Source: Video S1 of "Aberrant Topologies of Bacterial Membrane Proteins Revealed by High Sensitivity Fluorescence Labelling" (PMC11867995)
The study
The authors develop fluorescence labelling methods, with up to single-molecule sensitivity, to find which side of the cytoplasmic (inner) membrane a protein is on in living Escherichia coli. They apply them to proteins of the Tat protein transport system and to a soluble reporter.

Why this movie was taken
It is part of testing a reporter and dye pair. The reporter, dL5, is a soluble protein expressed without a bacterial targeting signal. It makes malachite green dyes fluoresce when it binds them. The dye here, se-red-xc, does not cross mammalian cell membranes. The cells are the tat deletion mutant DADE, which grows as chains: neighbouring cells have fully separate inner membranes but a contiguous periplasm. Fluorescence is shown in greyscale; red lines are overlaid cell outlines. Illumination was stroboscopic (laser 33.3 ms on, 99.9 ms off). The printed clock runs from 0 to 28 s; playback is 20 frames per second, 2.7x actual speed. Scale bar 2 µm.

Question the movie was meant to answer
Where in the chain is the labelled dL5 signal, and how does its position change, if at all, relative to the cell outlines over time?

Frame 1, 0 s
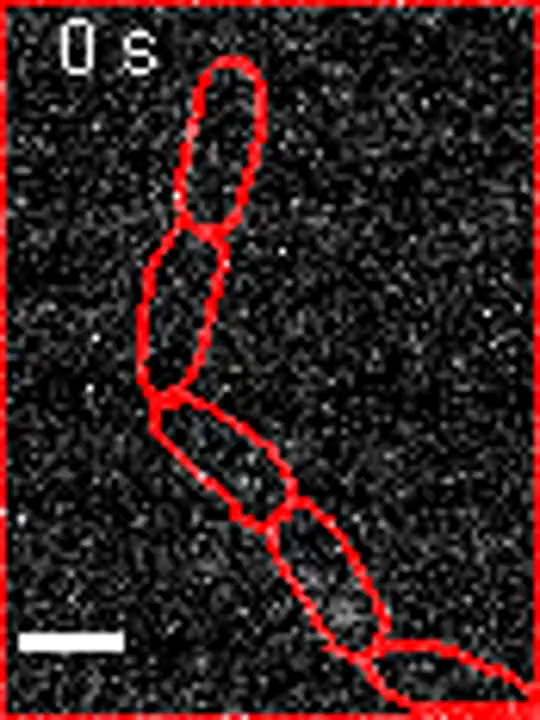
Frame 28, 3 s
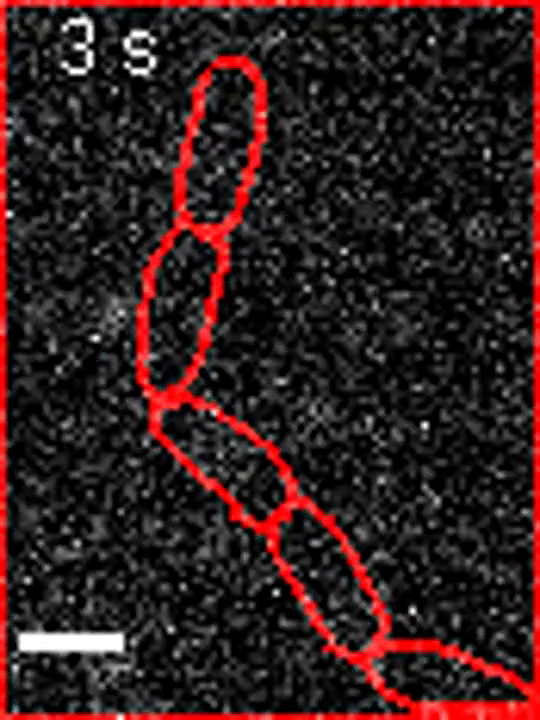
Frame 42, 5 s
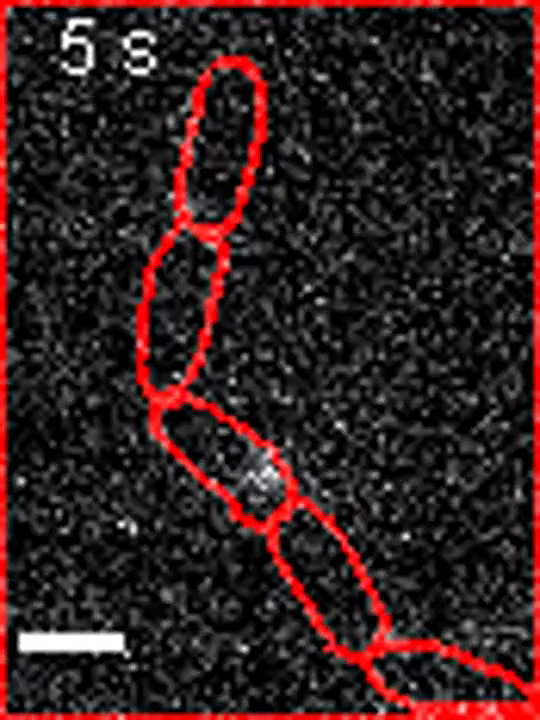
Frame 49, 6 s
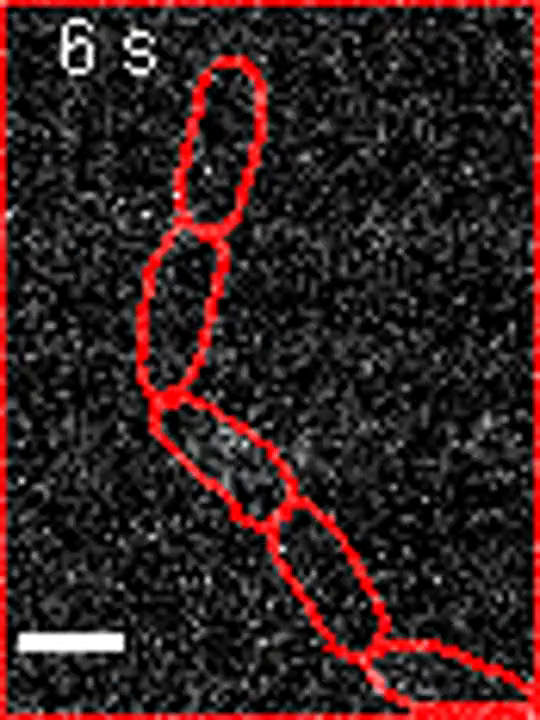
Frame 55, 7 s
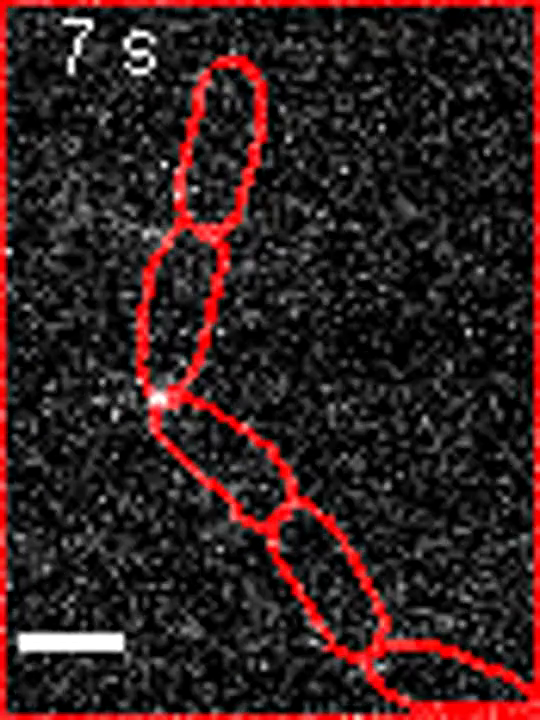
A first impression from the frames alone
Untargeted dL5 passes from cell to cell, so at least some is probably in the shared periplasm. Frames: a single mobile signal is followed across junctions in short steps, in both directions, and the cell it leaves goes dark. Established: inner membranes of neighbouring DADE cells are separate while the periplasm is continuous, so a cytoplasmic protein should stay in one cell. Inference: a protein made without a targeting signal has reached the periplasm and still folds and binds dye there. Leakage, lysis of a chain member, release through a channel or uptake of released protein are all open. It matters because a reporter meant to report the cytoplasmic side would give rare false periplasmic signals at single-molecule sensitivity.

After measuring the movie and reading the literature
Untargeted dL5 roams the shared periplasm: authors' result
In one bacterial chain, a protein made without any export signal wanders from cell to cell, so it has very probably slipped into the space the cells share outside their inner membranes, which is what the authors took this movie to show.

What the movie cannot do comes first. It holds one chain with no control, so it cannot by itself tell periplasm from outer surface, and it shows nothing of how the protein got out. Those steps rest on the paper.

The tat deletion strain DADE grows as chains: each cell has its own inner membrane, while the periplasm runs on between cells. A cytoplasmic protein should stay in one cell. Here a spot of dL5, made without a targeting signal, does not. It stands above noise in 150 of 215 frames, against none for the same mask on background. Up to frame 207 it changes nearest cell 28 times; 6 of these are firm, going more than 0.8 µm past a junction. The firm ones run from the fourth cell to the third, second and first, back to the second and third, and to the second again, at the times the first reader gave. It also touches the near pole of the fifth cell.

Is it one molecule? Steps at crossings are no longer than elsewhere (0.67 against 0.74 µm), and a random handover would seldom look so short (median probability 0.07). Against this, five of the six firm crossings are weak taken alone, 63 of 207 frames are too dim to place the spot, one step is 2.42 µm, and a clear second spot appears in 3 of 207 frames. After frame 207 a second emitter has probably appeared. A single main traveller remains the best reading, on the whole track and not on each crossing.

Positions avoid the cell axis: a filled cell is rejected strongly (p=7e-13), though a perfect shell does not fit either (p=0.002), and sharper edge spots bias detection.

With the paper's controls (no labelling without dL5; localisations like periplasm-targeted dL5), the periplasm is well supported for this chain. That it applies to other untargeted proteins is the authors' inference, untested here.

It is not new. The text says the molecules are mobile along the chains, which puts them in the periplasm. Figure 2F plots this same trajectory, agreeing with my detections at frames 3, 33, 143 and 164. Figure S2 shows a second chain. Figure 3 finds no significant role for Tat, division or MscL and more leak in prlA4, hence a tentative assignment to Sec. Bulk excretion of signal-less protein into the periplasm was reported earlier, there depending on MscL (PMC5790912).

What is left is a diffusion estimate of 1.5-1.75 µm²/s and an unresolved hint that junctions hinder the protein little. This is a faithful rediscovery of the authors' result.

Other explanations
1. One emitter off, another on. For: five of six firm crossings are individually weak, the 2.42 µm step, occasional second spots. Against: crossing steps equal ordinary steps; 23 of 28 below 0.25 under the random-handover model. About 3% for the whole track to frame 207; likely for frames 208-211.
2. Cytoplasmic face of the inner membrane. Against: separate inner membranes with 6 firm crossings. About 1%.
3. Outer surface: free dye, adsorbed protein or vesicle. For: DADE sheds dL5-containing outer-membrane vesicles, off-chain flashes are seen, not separable in the movie. Against: no labelling without dL5 in the paper; motion follows the chain. No protease test seen in the passages read. About 3%.
4. Lysis of a cell supplying periplasmic dL5. Same place, different source; no dead-cell stain seen. Against: leak persists without spinning or medium exchange and rises in prlA4. About 10% for the source.
5. Incomplete septation. Against: separate inner membranes and off-axis positions. About 1%.

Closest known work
PMC11867995 (source paper, opened): same movie, same observation, same inference. Left as new: only my crossing counts and D.
PMC5790912 (opened in part): signal-less proteins reach the E. coli periplasm in bulk, MscL-dependent, under overexpression and stress. Same: untargeted protein crosses the inner membrane. Differs: fractionation rather than single molecules, and the source paper finds no significant MscL effect.
PMC10070815 (abstract only): regulation of that MscL excretion.

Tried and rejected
Duplicate frames: none. Noise as spot: 0 background frames at z>8. Emitter handover: disfavoured overall, not excluded for single crossings, likely at frames 208-211. My earlier entry into cell 5: narrowed to contact with its near pole. My earlier shell fit: a perfect shell is also rejected. Depth-to-outline test: uninformative. Chain intensity for counting emitters or a bleaching step: too noisy. Junction barrier: unresolved. Literature searches gave nothing closer.

